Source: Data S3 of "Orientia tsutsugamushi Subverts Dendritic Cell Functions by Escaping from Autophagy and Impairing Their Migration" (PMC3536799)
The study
The authors infect mouse bone-marrow-derived dendritic cells (from Rag2 knock-out mice) with O. tsutsugamushi, the intracellular bacterium that causes scrub typhus, and examine their activation, autophagy and migration.

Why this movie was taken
It is one of a set of 3D chemotaxis movies comparing unstimulated, LPS-stimulated, live-infected, UV-inactivated-bacteria-treated and infected plus LPS-treated cells. This one shows cells given live bacteria (about 10 per cell; 20 h in the general protocol). Cells are embedded in a collagen gel (1.5 mg/ml) in a channel slide; gel with the chemokine CCL19 (1.2 µg/ml) was cast on the opposite side, presumably the cell-free top of the frame, though no label confirms this. Single greyscale transmitted-light panel, no fluorescent marker; bacteria are not labelled. Imaged for 4 h; tracking used 2 min per frame. The file has 288 frames, about 120 distinct, so many repeat. No scale bar or clock.

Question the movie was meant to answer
How do dendritic cells infected with live O. tsutsugamushi move in a 3D collagen matrix with a CCL19 gradient?

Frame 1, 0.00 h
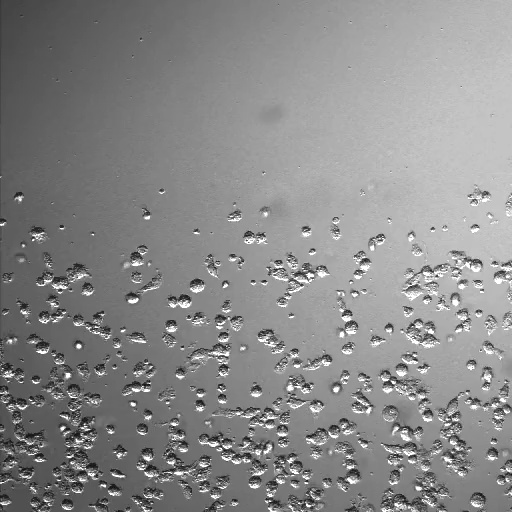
These are mouse bone-marrow-derived dendritic cells, sentinels that capture microbes in tissue and then carry antigen to lymph nodes. In other work, maturing dendritic cells raise the chemokine receptor CCR7, which reads CCL19 and CCL21. In 3D collagen they crawl in an amoeboid way: actin polymerisation pushes the front through gaps in the fibres, and actomyosin contraction squeezes the rear and nucleus after it, with little need for integrin adhesion. *Orientia* is an obligate intracellular bacterium that escapes into the cytosol. The experiment asks whether cells exposed to live bacteria can turn danger sensing into directed movement up a CCL19 gradient, presumably toward the cell-free gel. A shortfall could come from weak CCR7 signalling, poor polarity or a defective motor, and speed and direction would have to be judged separately.

At the start, the population is mixed. Many cells are round, with no evident front or rear, while others are elongated, ruffled or drawn into tapered processes, so some already have a polarised cytoskeleton. Many touch in chains and clumps, which may hinder movement. Their long axes share no obvious direction, and the gel beyond the loose cell border is nearly empty. One still frame cannot show motility, and unlabelled bacteria leave each cell's infection unknown.

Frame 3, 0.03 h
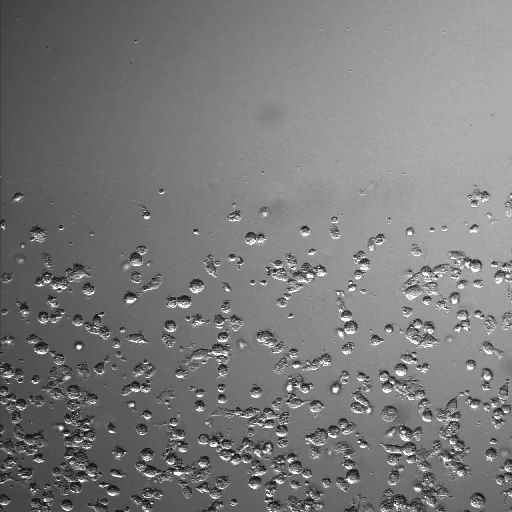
Over about two minutes the cells remodel their edges more than they travel. Near the loose border, one elongated cell rounds up and its body shifts slightly toward the empty gel, by less than its own length. In a nearby clump, a cell draws in much of its pointed tip, while deeper in the gel a round cell becomes slender and tapered. Actin and myosin are probably protruding and contracting in these cells, so their motor machinery works at least locally; rolling or tilting in the gel could explain some shape changes.

Most cells and chains keep their arrangement, and no group advances toward the presumed CCL19 side. In other work, fast dendritic cells cover several micrometres per minute in collagen, so a steady migrator could show only a modest step here. A small shift shared by much of the field is probably stage or gel drift and should not count as migration. Directional bias cannot be judged yet.

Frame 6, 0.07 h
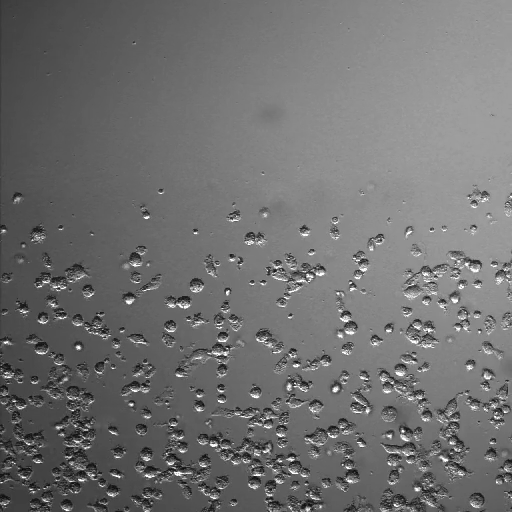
A few dendritic cells keep cycling between compact and stretched shapes, which points to working actin protrusion and actomyosin contraction but yields almost no travel. At the loose border, a compact cell, probably the one that rounded up earlier, draws out into a slim, bent body. Its long axis now points roughly toward the empty gel, yet its centre barely moves, so it has polarised without advancing. Deeper in the gel, a teardrop-shaped cell lengthens its tapered end toward a neighbouring chain, while a slender cell elsewhere shortens and thickens.

Extension and shortening in different cells at once suggest that each cell remodels on its own schedule. Repolarising cells may be probing collagen gaps before the rear follows, or failing to hold a stable front; two minutes cannot separate these. Most round cells and clumps stay put, and the border does not advance. One cell's alignment is not evidence of CCL19 guidance.

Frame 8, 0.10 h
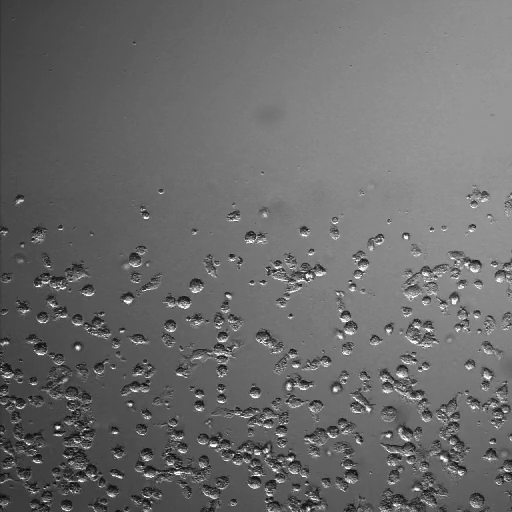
The border dendritic cell that had stretched toward the empty gel loses its polarity within about two minutes. It pulls back into a compact body, and its centre ends slightly farther from the empty gel. Its earlier extension therefore did not become a lasting front. Actomyosin contraction probably overcame protrusion before the cell gained a hold on the collagen; a tilt within the gel could add to the apparent shortening.

Another irregular cell near the border, on the far side of the field, also becomes compact, as does a small pointed cell below a short chain. Meanwhile, a small cell beneath a larger cluster sends out a thin spike, so protrusion continues elsewhere. The motor machinery thus works at least locally, but these cells are not turning shape change into travel. Most clumps and round cells stay in place, and the border does not advance. Six minutes is still too short to separate slow migration from a failure to keep polarity, or to judge any CCL19 response.

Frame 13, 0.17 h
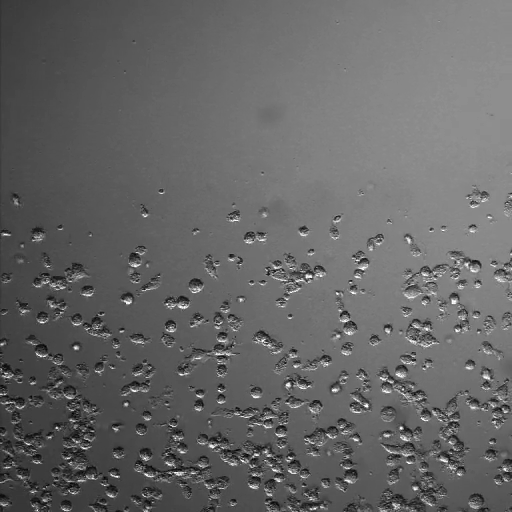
At least one dendritic cell now turns shape change into travel, which softens my earlier reading that remodelling yields almost no displacement. A small cell capping a vertical chain deeper in the gel leaves its neighbours and moves sideways by one to two of its own diameters. Because nearby cells stay in place, this is not field drift. Its path runs roughly across the presumed CCL19 axis, so it shows motility without guidance.

The border cell that had stretched toward the empty gel and then rounded up now goes the other way: it elongates, backs off by less than its own length and touches a neighbour lying deeper. Its brief up-axis stretch therefore did not set its direction of travel. Toward the opposite edge, another compact border cell stretches out again and shifts slightly sideways. The cross-shaped chain straightens a branched process into a thin lateral spike. Actin protrusion is probably restarting repeatedly in different directions, perhaps steered by contacts or collagen gaps.

Most cells remain in place and the border has not advanced. Ten minutes is too short to rule out a weak bias.

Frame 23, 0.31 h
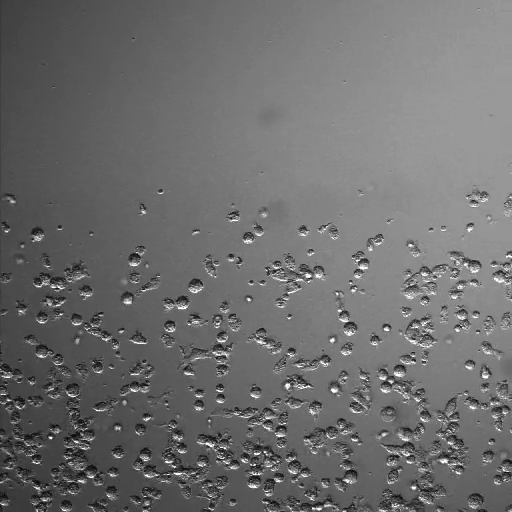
Some dendritic cells now sustain polarity long enough to crawl, but they head in different directions. The clearest one pulls free of a dense column deep in the gel, then stretches into a slender body and moves steadily sideways by roughly its own diameter over eight minutes. Its neighbours stay put, so this is active movement, probably protrusion at the front matched by contraction at the rear. It runs mainly across the presumed CCL19 axis.

Border cells disagree too. The smaller member of a touching pair climbs around its partner toward the empty gel, while a small cell elsewhere slips back and sideways against a larger neighbour, sending out fine processes. In the cross-shaped chain, the lateral spike withdraws and branched processes now spread on the opposite side, so that protrusion was exploratory.

Most cells remain in place and the border has not advanced. The motor works in a minority, without visible shared guidance, though a gradient still forming or short sampling could hide a weak bias.

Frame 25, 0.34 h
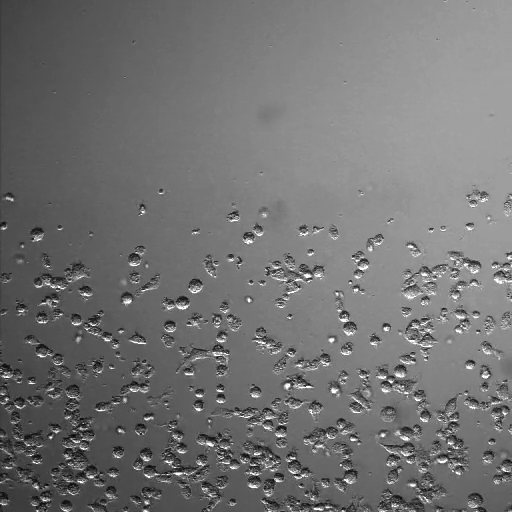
The small border dendritic cell that had been touching a larger neighbour, probably the one that earlier slipped up against it, now lets go, so that contact was brief. In about two minutes it crosses roughly its own length sideways, toward a round, spiky cell on the other side. Both neighbours stay put, so the cell moved itself. Its tapered end still points toward the partner it left, which fits a rear being pulled in by actomyosin behind a new front, although one step cannot exclude a reaching process. The path again runs across the presumed CCL19 axis.

Deeper in the gel, a slender cell rounds up without clear travel, while the cross-shaped chain consolidates its branches into a longer arched process. Cells can therefore still switch polarity and break contacts, but each does so on its own course. Most clumps hold, and the border does not advance; this remains too early to exclude a weak bias.

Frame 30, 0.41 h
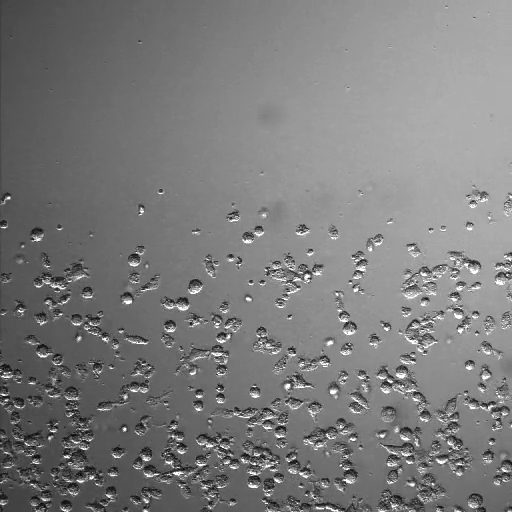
The small border dendritic cell completes its sideways crossing and ends against its round, spiky neighbour, so its last step was true travel rather than just a reaching process. The two first touch end to end, then form one compact outline with no tail left behind, which fits actomyosin pulling in the rear. Overlap, tight adhesion and engulfment would look alike here.

Another border cell rounds up and then spreads again within about four minutes, so polarity stays short-lived there. Deeper in the gel, a tapered cell lengthens across the presumed CCL19 axis, and a ruffled cell in a cluster stretches away from the empty gel until it bridges to the next chain. The arched process of the cross-shaped chain partly withdraws.

Several of these movements end in contacts, so neighbours may be capturing or halting motile cells, though crowding alone could cause this. The border still does not advance, and no shared direction is visible.

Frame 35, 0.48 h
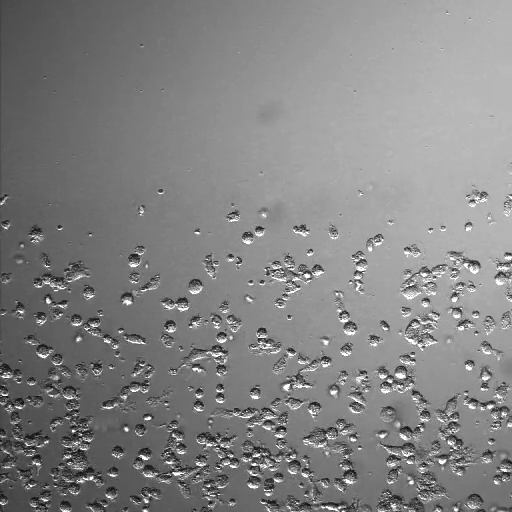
Contacts between dendritic cells prove reversible, which weakens my suggestion that neighbours capture motile cells. Deep in the gel, an elongated cell wrapped around a round partner peels off over about four minutes, staying joined by its trailing end, then lets go and rounds up. The partner stays put, so the detaching cell probably pulled its own rear free by actomyosin contraction. It ends slightly nearer the empty gel, a step too small to count as guidance. Elsewhere, a ruffled link in a long chain draws in, leaving a compact cluster separated from the rest.

Protrusion continues in parallel. A branched cell anchored to a column gathers its frayed process into a thin arm with a knobbed end, pointing sideways and away from the presumed CCL19 side, while its body stays in place. A bent cell nearer the border contracts within two minutes and later spreads again.

The cells thus keep remodelling and releasing neighbours, yet travel little. The border has not advanced.

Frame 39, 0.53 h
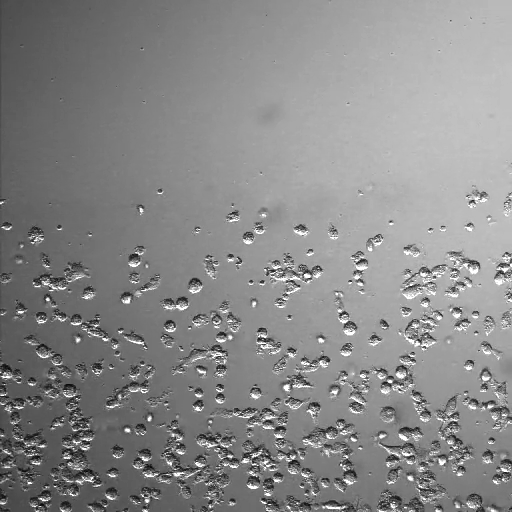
Contraction and renewed spreading continue side by side, so the dendritic cells spend more effort on shape than on travel. Deep in the gel, a frayed cell that spreads a broad fringe draws it in within about two minutes, leaving a tighter cluster. A ruffled cell at the end of a vertical chain nearer the border also shrinks to a small remnant. Meanwhile a cell near the side of the field spreads into a ruffled, angular sheet, and a teardrop-shaped cell gains a thin tail pointing away from the empty gel. Actin protrusion and actomyosin retraction are probably alternating locally, without one stable front winning.

Beside a large round cell, a small blurred body becomes a curved strand reaching a neighbour, then disappears; it may have retracted, merged or left the focal plane. A small compact cell turns and moves about its own width, partly away from the presumed CCL19 side. The border holds, and these changes show no common direction.

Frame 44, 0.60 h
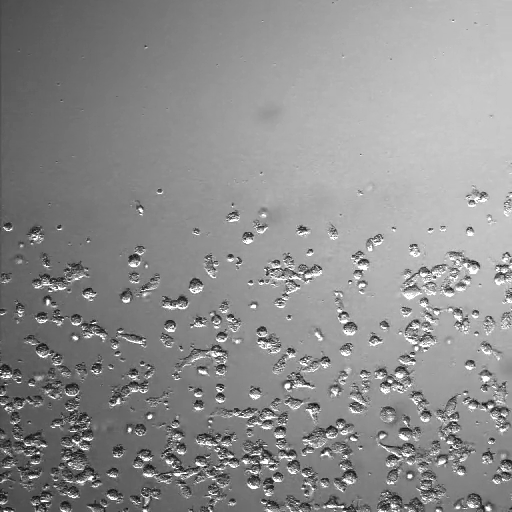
Dendritic cells keep reaching for neighbours without moving off. On the flank of the population, a small cell beside a short chain gains a thin strand to a round cell in the next cluster within about two minutes. Its compact body then narrows into a slender bridge. The strand appears while both sides hold position, which suggests an actin-driven protrusion rather than a tether stretched between separating cells, though a process coming into focus could look similar.

The bent border cell swings its long axis from sideways to roughly along the presumed CCL19 axis, then rounds up a few minutes later. Its polarity again collapses before it travels. Another small border cell extends a fine tip toward the empty gel with little body movement, while a long cell deep in the population shortens abruptly into a ruffled body, probably by actomyosin contraction.

The border still holds. One tip pointing the right way is a single probe, not evidence of guidance.

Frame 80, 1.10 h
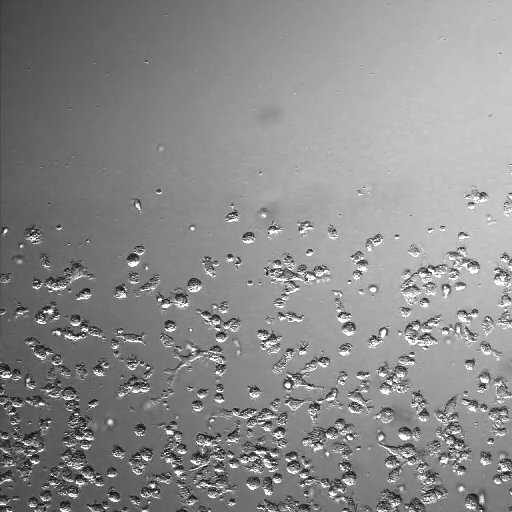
Over this half hour a few dendritic cells keep crawling, but the population still gains no ground. The clearest traveller, an isolated cell behind the border, moves in small repeated steps and covers roughly two to three cell diameters. It starts compact and ends spread and ruffled, heading sideways and partly toward the empty gel. If it is about 15 µm wide, its net speed is probably near 1–2 µm/min, slow for a dendritic cell in collagen. One partly up-axis path is not evidence of CCL19 guidance.

A small border cell leaves its round partner sideways. Deeper in, the strand joining two clusters breaks within about ten minutes and the ring-like cluster loosens, while another cell stretches into a bridge between neighbours. Adhesions thus keep turning over. The long arched process persists and forks, reaching back into the population, so stable protrusion need not pull its cell forward. Weak traction or crowding could explain that, and infection's contribution remains unknown.

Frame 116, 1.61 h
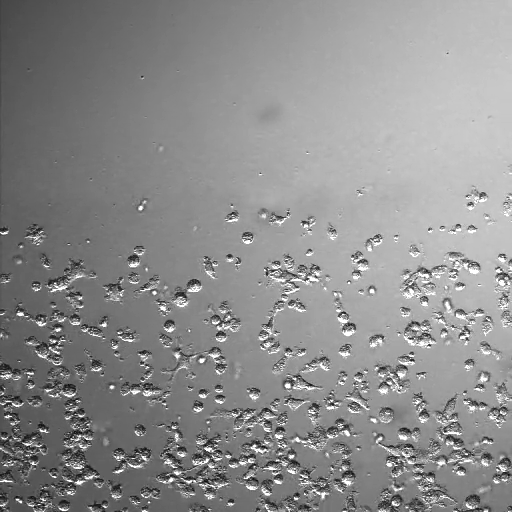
The dendritic cells keep crawling and reshaping, but over this half hour their movements still do not add up to an advance. The clearest up-axis move comes from a small cell at the edge of a cluster behind the border. It frees itself and climbs about two of its own widths toward the empty gel in roughly twenty-five minutes, until it meets a round cell, so its speed is probably near 1 µm/min if it is 10–15 µm wide. At the border, another cell shifts about its own width the same way and meets a round neighbour, while the earlier elongated cell in front becomes compact and refractile. Rounding or injury could explain the latter.

Elsewhere a round cell spreads into a spiky, flattened star within about ten to fifteen minutes, then holds that shape without travelling. Protrusion in several directions at once probably leaves no dominant front. The arched process deeper in the gel withdraws its far end late in the interval and becomes a shorter, multi-armed shape, still joined to its neighbours. Two mid-field clusters become linked by a slender bridge.

Many large round cells barely move, so stage drift is minor and much of the population is nonmotile. Infection, maturation state or poor viability could each contribute; two short up-axis moves do not establish CCL19 guidance.

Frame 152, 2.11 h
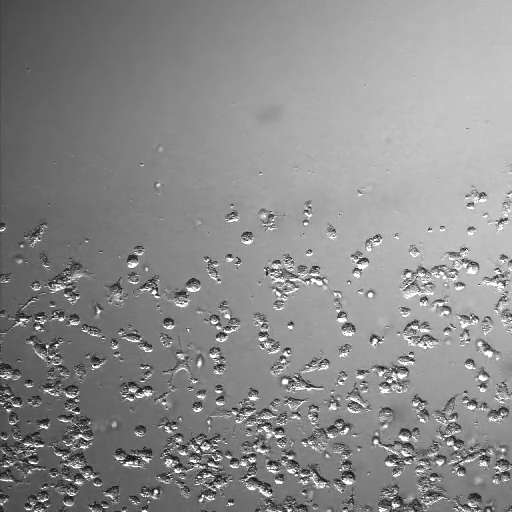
A leading dendritic cell, isolated ahead of the border, now makes real progress into the empty gel. It moves sideways while compact and refractile, then turns up the presumed CCL19 axis, covering about two of its own lengths over the half hour. If it is the refractile cell I noted earlier, injury becomes less likely, though passive drift is not fully excluded.

Other cells show how poorly such gains are held. The small cell that had climbed two widths out of its cluster turns round after about ten minutes and returns all the way, ending back against its former neighbours. It can crawl in either direction, so its climb was probably not a committed response to CCL19. At the border, by contrast, a spiky cell aligns with the presumed axis and begins to edge upward, leaving a small round body behind it.

Deeper in, the multi-armed cell separates from the chain beside it and keeps thin arms, one reaching up-axis, without leaving its place. The long arc of cells breaks, while an open row contracts into a tight cluster, probably through adhesion and actomyosin tension. At the flank, a very long, thin strand appears within the last ten minutes or so; rapid protrusion or a tether behind separating cells could produce it. The star-shaped cell stays put, and the border as a whole does not advance.

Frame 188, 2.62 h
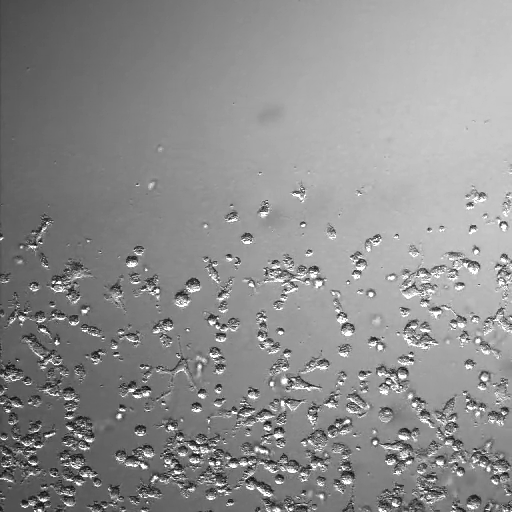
A border dendritic cell now makes one of the clearer moves up the presumed CCL19 axis. It leaves a small round partner behind and advances about its own length over the half hour, becoming spiky. A ruffled neighbour draws itself compact and shifts slightly the same way, while a cell at the flank stretches toward the empty gel. These steps hint at an up-axis bias at the border, but crowding behind the cells could also favour spreading into open gel.

The isolated leader does not keep its gain: it slips back, recovers and nets only about its own width sideways, which weakens my earlier reading of real progress. Deeper in, a small spindle-shaped cell creeps steadily sideways while rounding up.

The very long flank strand shortens into a spiky body, fitting actomyosin retraction. The multi-armed and star-shaped cells remain anchored. More bright, blurred bodies appear, probably cells shifting depth or rounding, so some travel may be hidden from this plane. Most of the population stays put.

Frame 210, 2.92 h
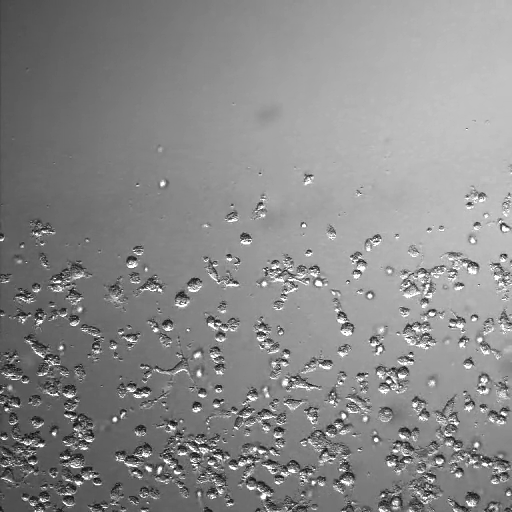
A few dendritic cells near the border keep inching up the presumed CCL19 axis, which mildly strengthens the hint of a bias there. The spiky cell in front climbs about its own length in eighteen minutes and ends more compact, while a neighbour behind it stretches toward the empty gel without its body moving far. If the leading cell is about 15 µm wide, it travels near 1 µm/min, so its motor works but slowly.

Deeper in, a small cell lengthens and creeps the same way until it touches the elongated cell ahead, so open space alone does not explain every up-axis step. The flank cell that had stretched toward the gel instead gathers its long rear into a compact, spiky body and its tip does not advance. The star-shaped cell loses its tail in place, and the multi-armed cell stays anchored. A refractile body ahead of the border moves sideways. Most round cells and clumps hold, so any guidance is confined to a minority.

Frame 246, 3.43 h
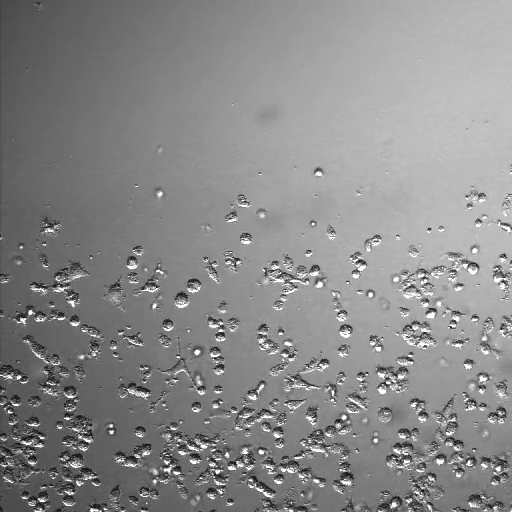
The up-axis movement at the border stalls, because the spiky dendritic cell that had been inching ahead loses its front. It gains only about half its own width, flattens sideways within the first fifteen minutes, drifts about one width across the presumed CCL19 axis and ends as a smooth, refractile sphere. Loss of polarity or injury would look alike, so its climb says little about lasting guidance. The neighbour behind it, which had stretched toward the empty gel, also turns: it crosses about its own length sideways, crawls over a stationary cell and gains little ground.

Other cells do climb. Behind the border, one cell leaves its slender partner within about ten minutes, moves up-axis by roughly two cell widths, then stalls against small round cells. Deeper in, a small cell quits a round neighbour and climbs about one to two widths before becoming compact and blurred, perhaps by changing depth. The isolated leader instead slips back toward the population by about its own width.

The multi-armed cell shortens its sideways arm, probably by actomyosin contraction, but keeps its up-axis arm and stays anchored. Most cells hold, so the pattern remains short bursts of motility in a minority, perhaps limited by poor persistence as well as slow traction.

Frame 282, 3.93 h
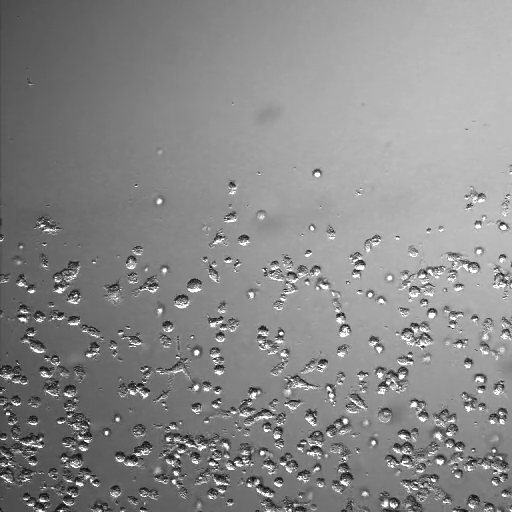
A few dendritic cells again climb the presumed CCL19 axis in short bursts, while much of the population contracts in place. The ruffled border cell that had turned sideways climbs obliquely by a little over its own width, mostly within about ten minutes, then pauses beyond its stationary neighbour. Behind it, a cell that appears to be the one I described as stalled leaves its small round partners and advances about two widths, so that stall was a pause.

The cell that had led the climb stays a motionless, refractile sphere throughout, so it does not recover a front, and the isolated leader slips a little farther back. Elsewhere, a fan-shaped cell, a long cell and a triangular process shorten into compact bodies, probably through actomyosin contraction. The multi-armed cell regains a fine strand toward a spindle-shaped cell below and still holds its sideways and up-axis arms, but stays anchored.

Over nearly four hours, the border cells show an intermittent up-axis bias without collective advance. Weak CCL19 sensing and poor motility both remain possible; without the comparison conditions, infection cannot be blamed.

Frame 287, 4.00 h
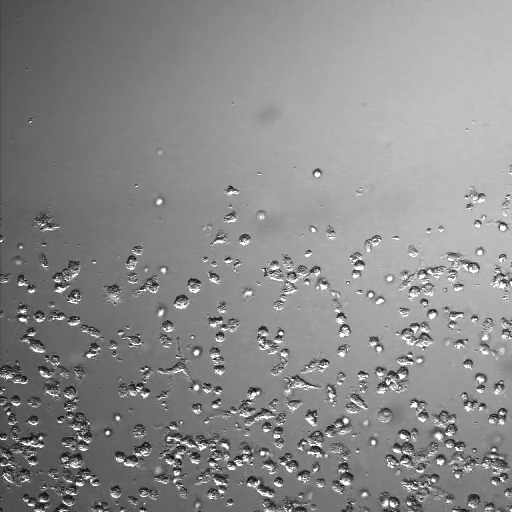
Over these last four minutes the dendritic cells give up elongated shapes more than they travel, and the border makes no final advance. The ruffled cell that had just climbed obliquely past its neighbour loses its alignment with the presumed CCL19 axis: it flattens sideways and its centre slips back slightly. The rounded cell farther out, once the best climber, does not move. Behind the border, a tapered cell draws its gelward tip into its body and rounds up, probably by actomyosin contraction. The spindle-shaped cell below the multi-armed cell also shortens into a ragged body, yet the strand between them persists and the multi-armed cell stays anchored.

Protrusion has not stopped: an isolated ruffled border cell spreads a fringe toward the empty gel with little body movement.

The movie thus ends with working but brief, poorly held polarity in a minority. Whether infection, weak CCR7 signalling or viability limits movement needs cell tracks and the comparison conditions.

